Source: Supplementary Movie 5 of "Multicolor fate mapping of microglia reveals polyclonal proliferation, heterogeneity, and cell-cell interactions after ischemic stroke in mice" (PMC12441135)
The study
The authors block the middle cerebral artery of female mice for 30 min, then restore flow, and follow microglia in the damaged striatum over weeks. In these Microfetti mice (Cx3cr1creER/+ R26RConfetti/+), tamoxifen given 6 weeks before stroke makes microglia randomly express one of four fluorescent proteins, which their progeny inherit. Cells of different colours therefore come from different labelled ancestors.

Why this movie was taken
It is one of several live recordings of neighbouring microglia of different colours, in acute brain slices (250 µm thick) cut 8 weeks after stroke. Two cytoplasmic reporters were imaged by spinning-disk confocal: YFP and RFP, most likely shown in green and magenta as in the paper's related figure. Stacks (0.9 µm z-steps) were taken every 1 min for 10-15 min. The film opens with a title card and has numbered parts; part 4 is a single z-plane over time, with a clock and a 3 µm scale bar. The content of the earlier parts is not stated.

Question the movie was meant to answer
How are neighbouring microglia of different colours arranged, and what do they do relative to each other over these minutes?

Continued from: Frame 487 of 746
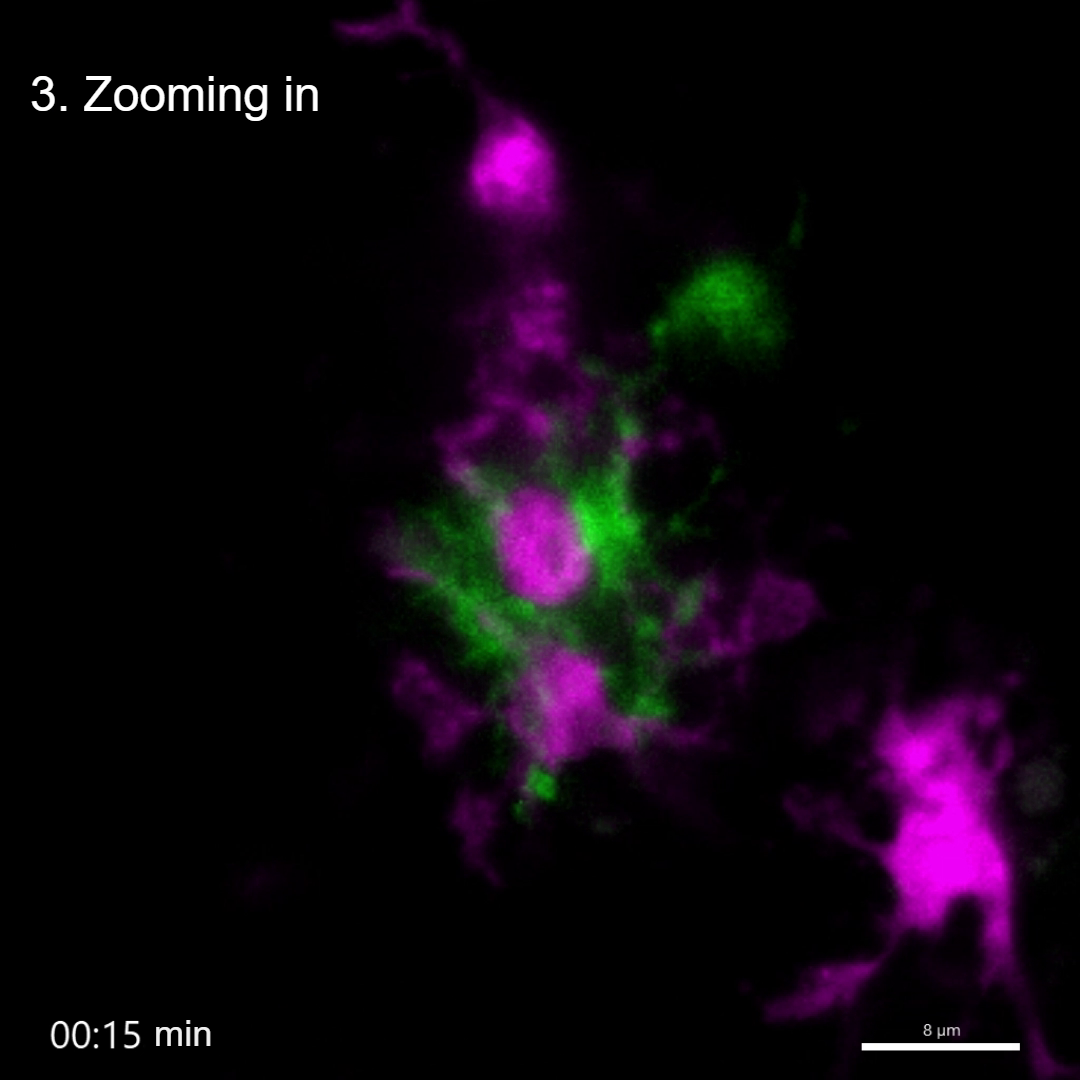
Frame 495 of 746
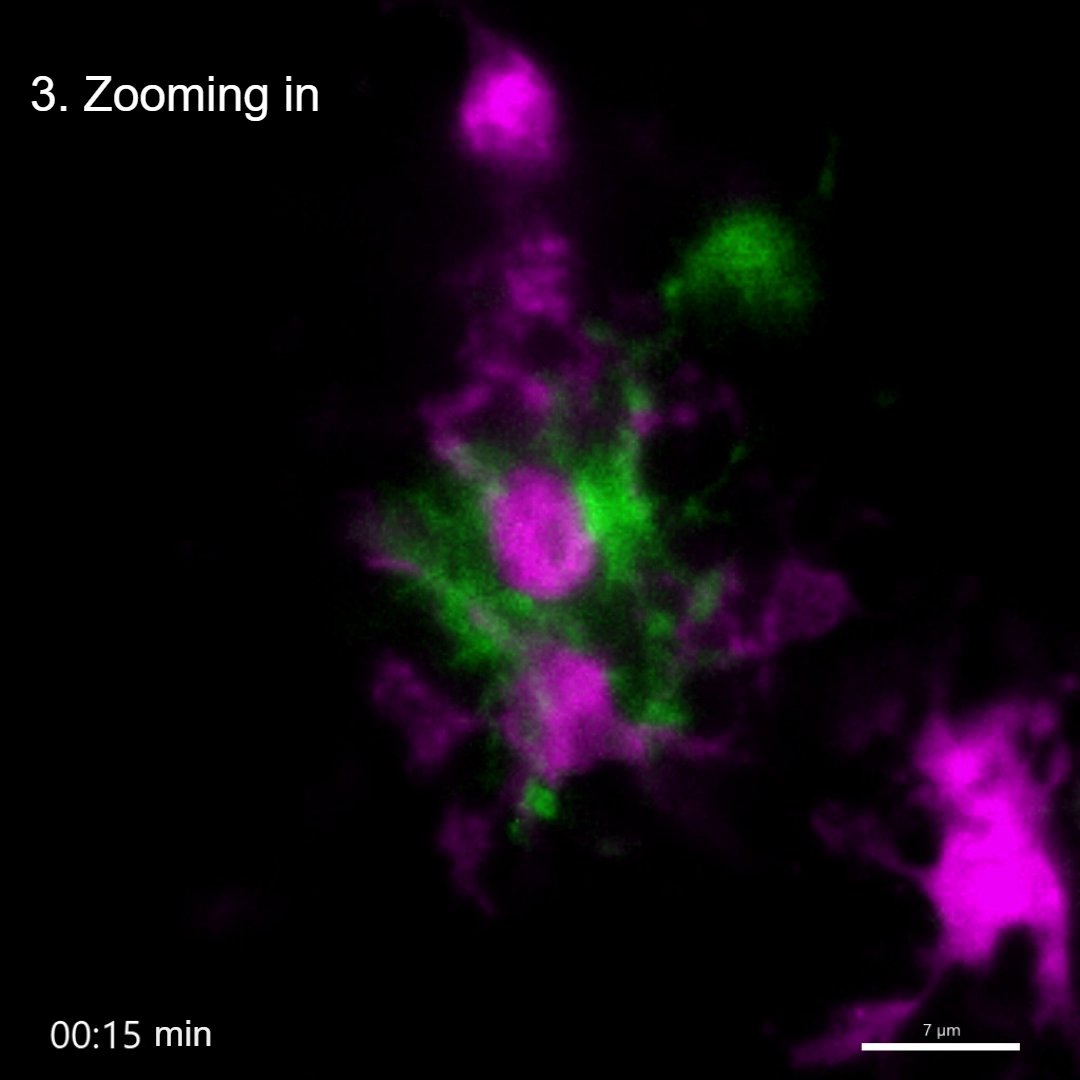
The microglia do not visibly change: the clock stays at 15 minutes and the same optical plane is only enlarged further, so the bright elongated RFP cell's apparent shift away from the cluster is not migration.

The closer view suggests that the YFP cell meets its two RFP-containing bodies differently. The oval is almost purely RFP, with YFP cytoplasm pressed along its flank, as expected where two whole cells abut. The second body has paler, mixed signal over one side, so a thin YFP sheet probably passes just above or below it, within the focal depth. Uptake of YFP material is less likely but not excluded.

Mixed signal also needs care because a faint round body beside the elongated RFP cell, and a small spot below the cluster, are similarly dim in both channels. They are probably autofluorescent, perhaps lipofuscin or debris in the old lesion, so a small two-channel spot alone does not show cytoplasm exchange. Most other faint bodies around the cluster carry RFP with little YFP and are more likely parts of microglia.

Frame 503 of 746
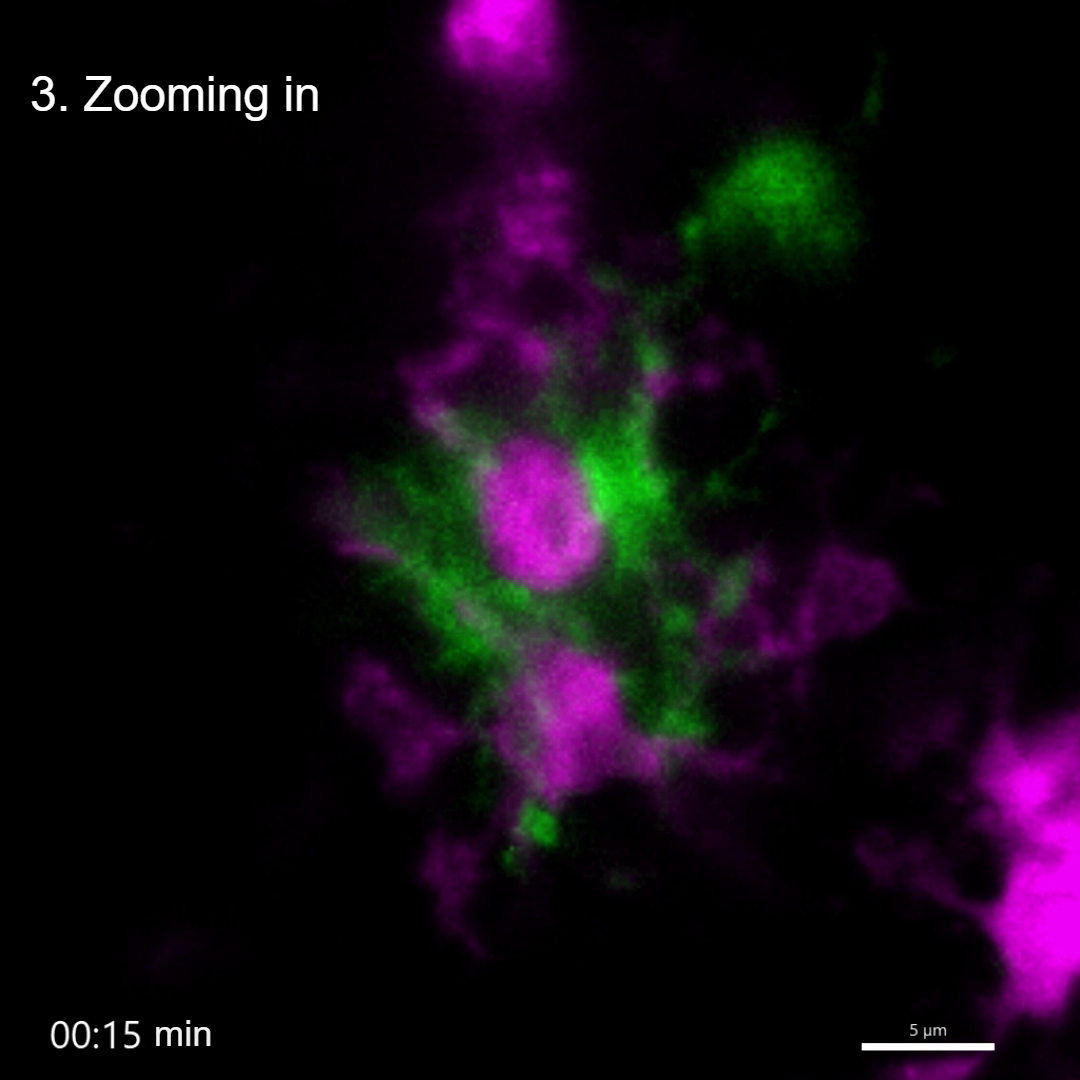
The microglia do not visibly change: the clock stays at 15 minutes and one optical plane is enlarged, so the bright RFP somata leaving the view are not moving away from the cluster.

The closer view shows more of the RFP bodies around the cluster. One, on the side facing the elongated RFP cell, is a mottled, angular body about 4 µm wide, joined to thin RFP strands that run up to the YFP cell's edge. Another mottled body lies on the opposite side, beside the second RFP body. Each is probably a swollen process or a grazing section through a microglial soma, so RFP contacts may surround the YFP cell as well as nest within it.

The elongated RFP cell, by contrast, sends a process about 5 µm toward the cluster that ends in a small, looped tip short of it. At this depth it makes no contact, so the entanglement remains local.

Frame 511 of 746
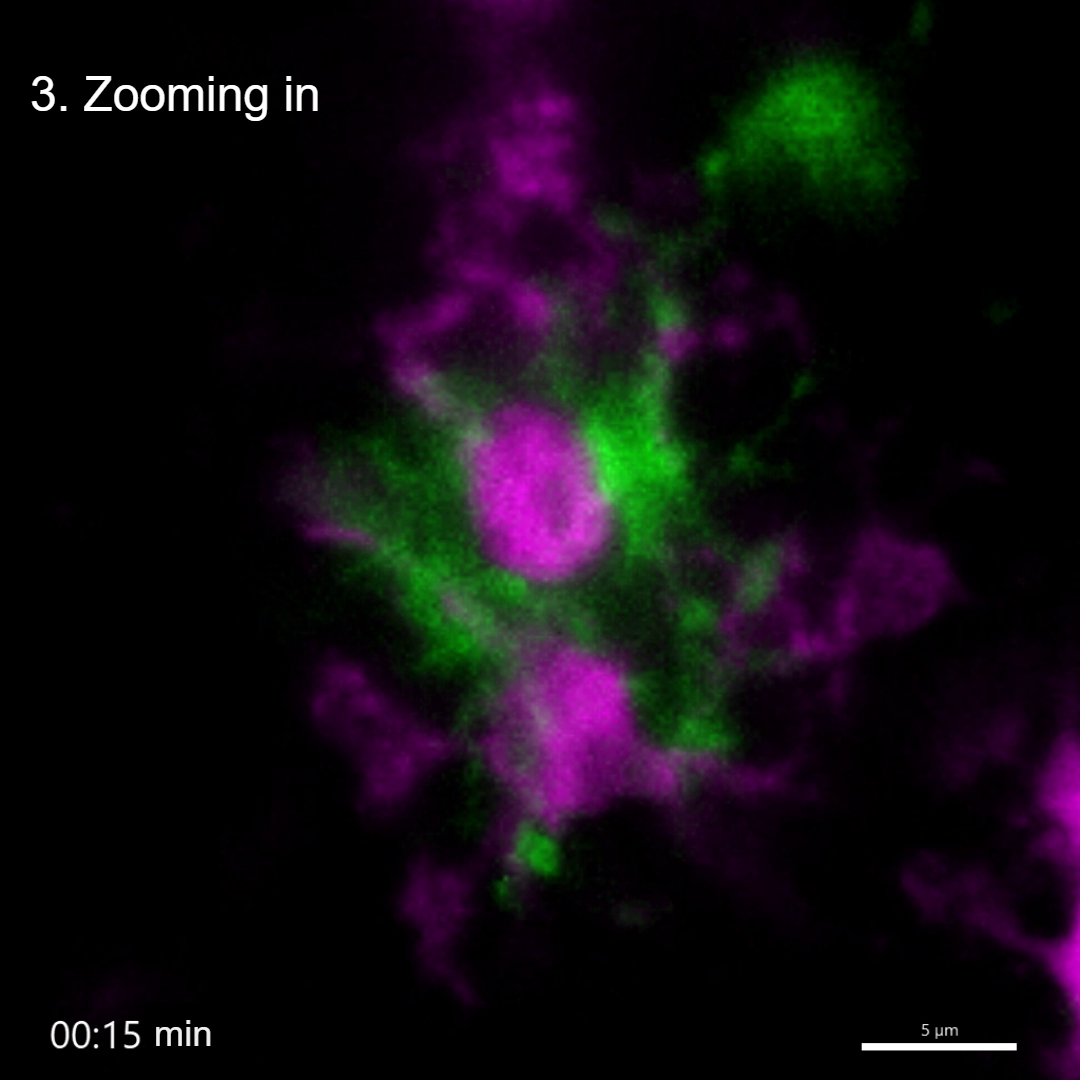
The microglia do not visibly change: the clock stays at 15 minutes and the same optical plane is only enlarged, so this adds detail about contact but not about behaviour.

That detail suggests that the cells interlock through their processes as well as their somata. A short pale strand, about 3 µm long and carrying both reporters, links the oval RFP body's shoulder to the RFP branches beyond it. In shallower planes this strand was a thick, nearly pure RFP process continuous with the oval, so here it is probably the lower edge of the oval's own process, overlaid by YFP folds. A longer one crosses the lacy YFP cytoplasm between the second RFP body and a thin RFP process at the YFP cell's far edge. Both fit living, branched partners better than engulfed debris.

A YFP bead of about 1.3 µm sits at the second body's tip. In deeper planes it widened and merged with YFP cytoplasm below the cluster, so it is probably the tip of a lobe or process of the YFP cell rather than a detached fragment.

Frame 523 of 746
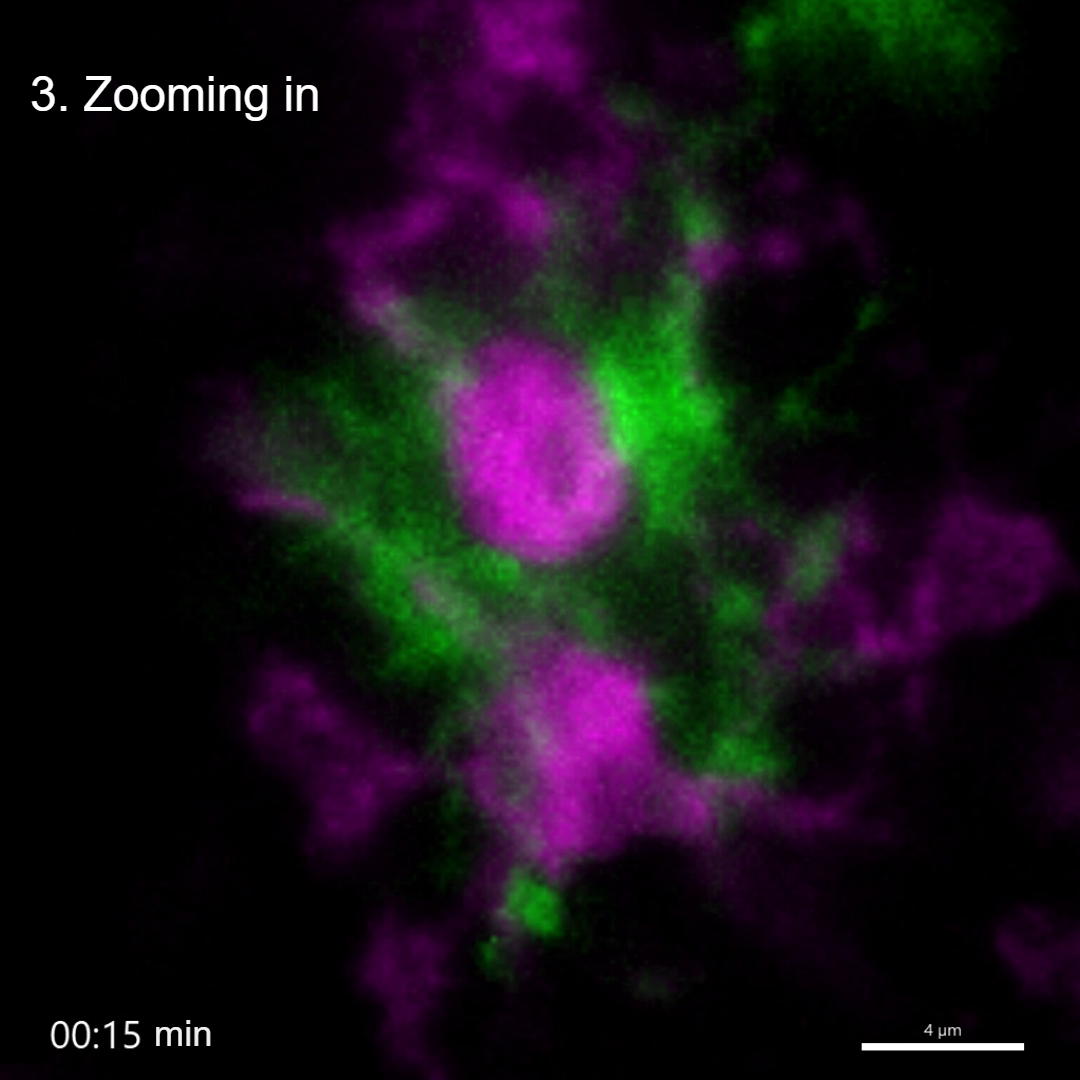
The microglia do not visibly change: the clock stays at 15 minutes and the same plane is only enlarged, so the YFP soma leaving the view has not moved away.

The closer view adds a probable process-to-process contact. From its densest part, beside the oval RFP body, the YFP cell sends a narrow arm where an RFP bead about 1 µm wide sits between two YFP stretches. More RFP beads continue sideways from it, so an RFP process probably crosses or presses against the YFP arm. Uptake of an RFP fragment would look similar in one plane.

The oval and dense YFP cytoplasm meet without a visible dark gap, but a gap of a few hundred nanometres or less would not show.

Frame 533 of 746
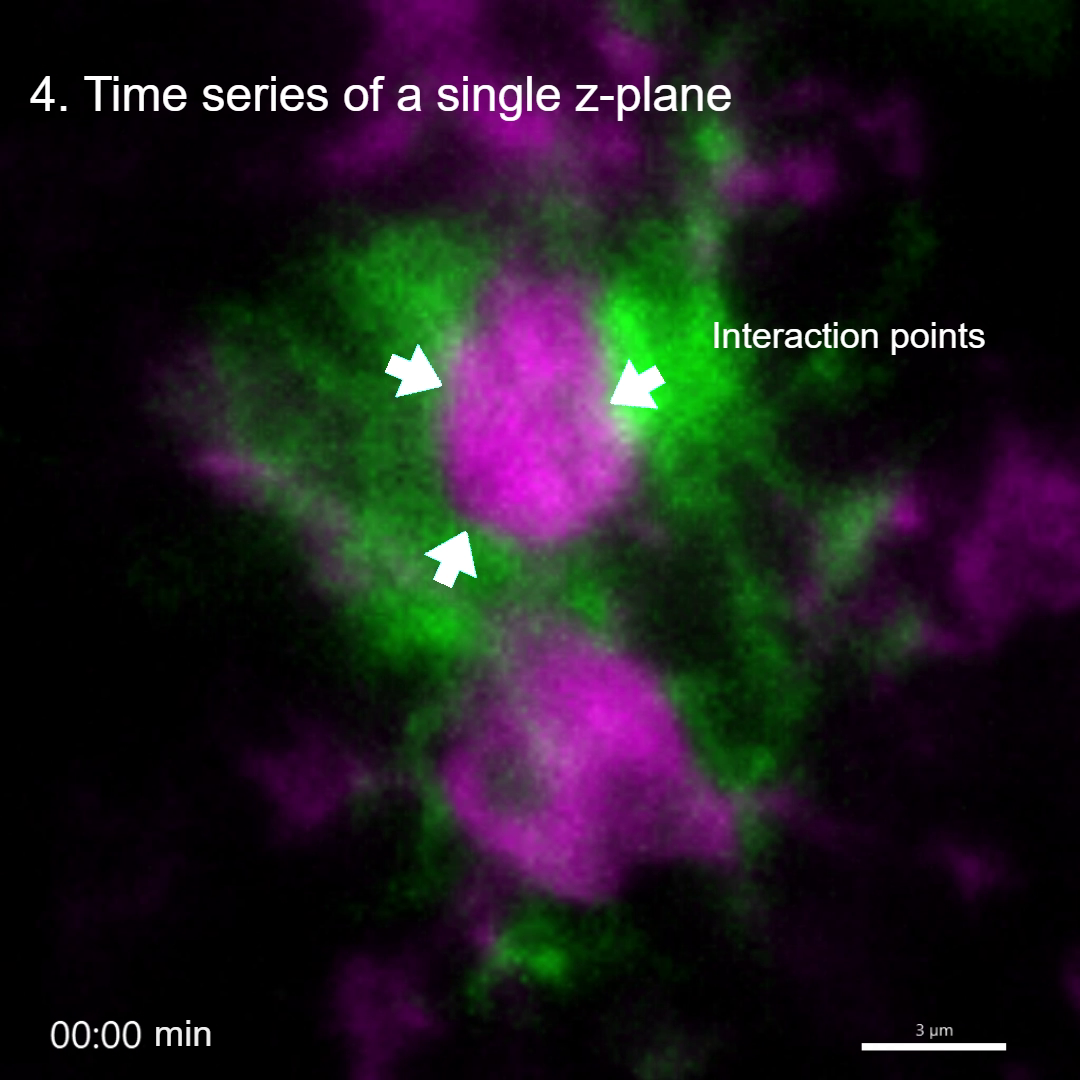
The clock returns to 0 min, so the microglia have not suddenly changed shape; the film is restarting in one optical plane. At this level the YFP cell already holds the oval RFP body, about 4 by 6 µm, on both flanks and along its base. The authors mark these three places as interaction points. A pale mixed rim follows the flanks, as expected for membranes closer than the resolution limit. Contact thus exists at both ends of the recording and does not depend on projection.

Compared with 15 min, the YFP cell has a thicker lobe beside the oval's narrower end, where only thin cytoplasm and the pale strand appear later. The oval lacks its dim patch, and the second RFP body is broader, with a hollow of about 1.5 µm, possibly a vacuole or a YFP-filled fold. The partners may therefore remodel while staying joined, but a small depth difference between the two views could look similar; the coming series should help decide.

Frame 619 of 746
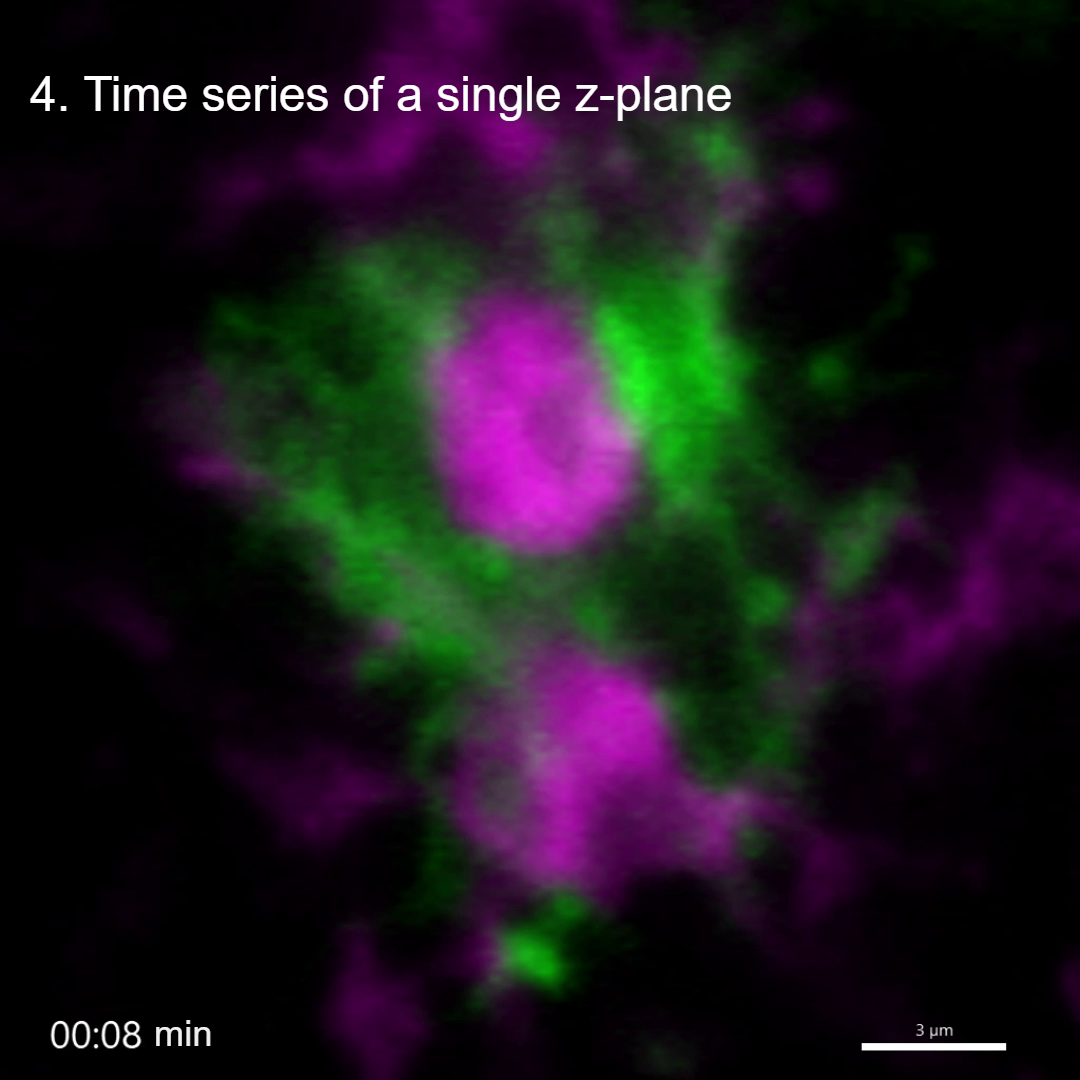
The YFP microglia holds its RFP partner through these eight minutes. The oval RFP body stays bordered by YFP cytoplasm on both flanks and, more thinly, at its base, so this is lasting contact rather than brief probing. Its narrower end draws in by about 0.4 µm, nearly all in the first 3-4 min, while a dim patch about 1 µm wide begins to emerge, possibly a vacuole or the edge of a nucleus. A focus shift could explain this early change, because the oval at 0 min matches a level a few tenths of a micrometre deeper in the stack already seen; from 2 min it stays at nearly one level.

Other changes continue after the oval has settled, so they are more likely local, probably actin-driven, remodelling. The YFP lobe beside the oval's narrower end thins into lacy strands, while the dense flank stays pressed against the oval. A pale strand reaches out from the oval's shoulder at 7 min and has largely faded at 8 min. The second RFP body loses some of its broad side and narrows, and the YFP bead at its tip becomes brighter and more compact. Nearby, a thin YFP process with a bulbous end becomes distinct. The oval shows no sign of being broken down.

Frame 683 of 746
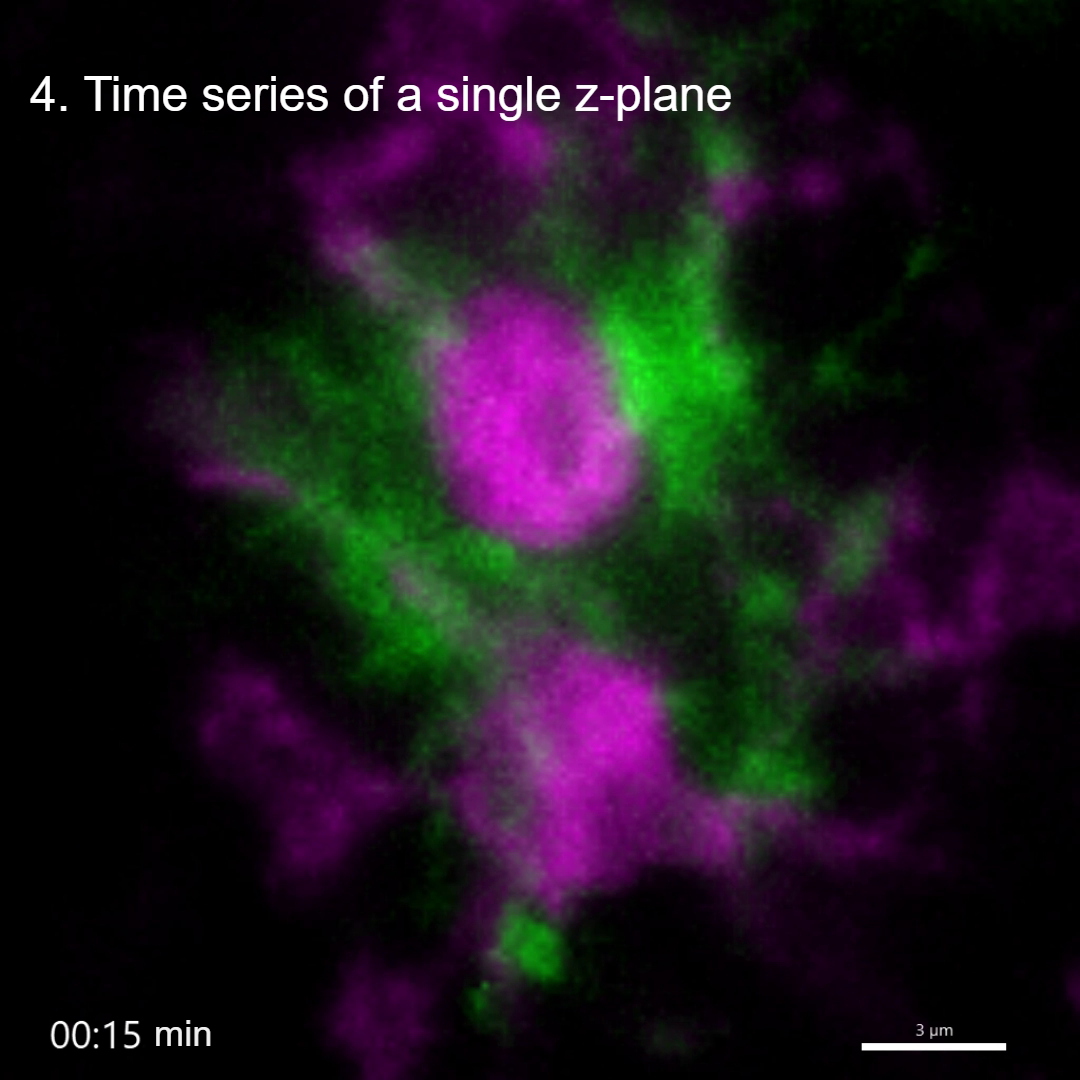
The YFP microglia keeps its RFP partner embraced to the end of the 15 minutes, while fine processes around the pair rearrange much faster than the somata. The oval RFP body barely changes in outline, its dim patch persists, and the dense YFP flank stays pressed against it. The oval also stays at nearly the same level, within about 0.2 µm, so drift of the whole tissue through focus cannot easily explain the changes around it.

The clearest change comes late. A YFP fold already leads away from the oval's shoulder at about 12 min. It turns pale and gains an RFP-rich outer end at 14 min, and by 15 min an RFP process bridges it to the branches beyond. The projected series had shown a short process at this shoulder from the start, lengthening at 14-15 min, so the oval is probably re-extending its own process rather than being reached by a new cell. Growth of 2-3 µm in a minute or two is plausible for microglia, though the process could also have tilted into this plane.

Beside the second RFP body, a small RFP process end that was present from the beginning enlarges into the mottled body from about 12 min, making a mobile process likelier than a fixed soma. On its other side, the second body's process lengthens unevenly. Such local, unsynchronised changes around a steady oval favour active remodelling over uniform drift.

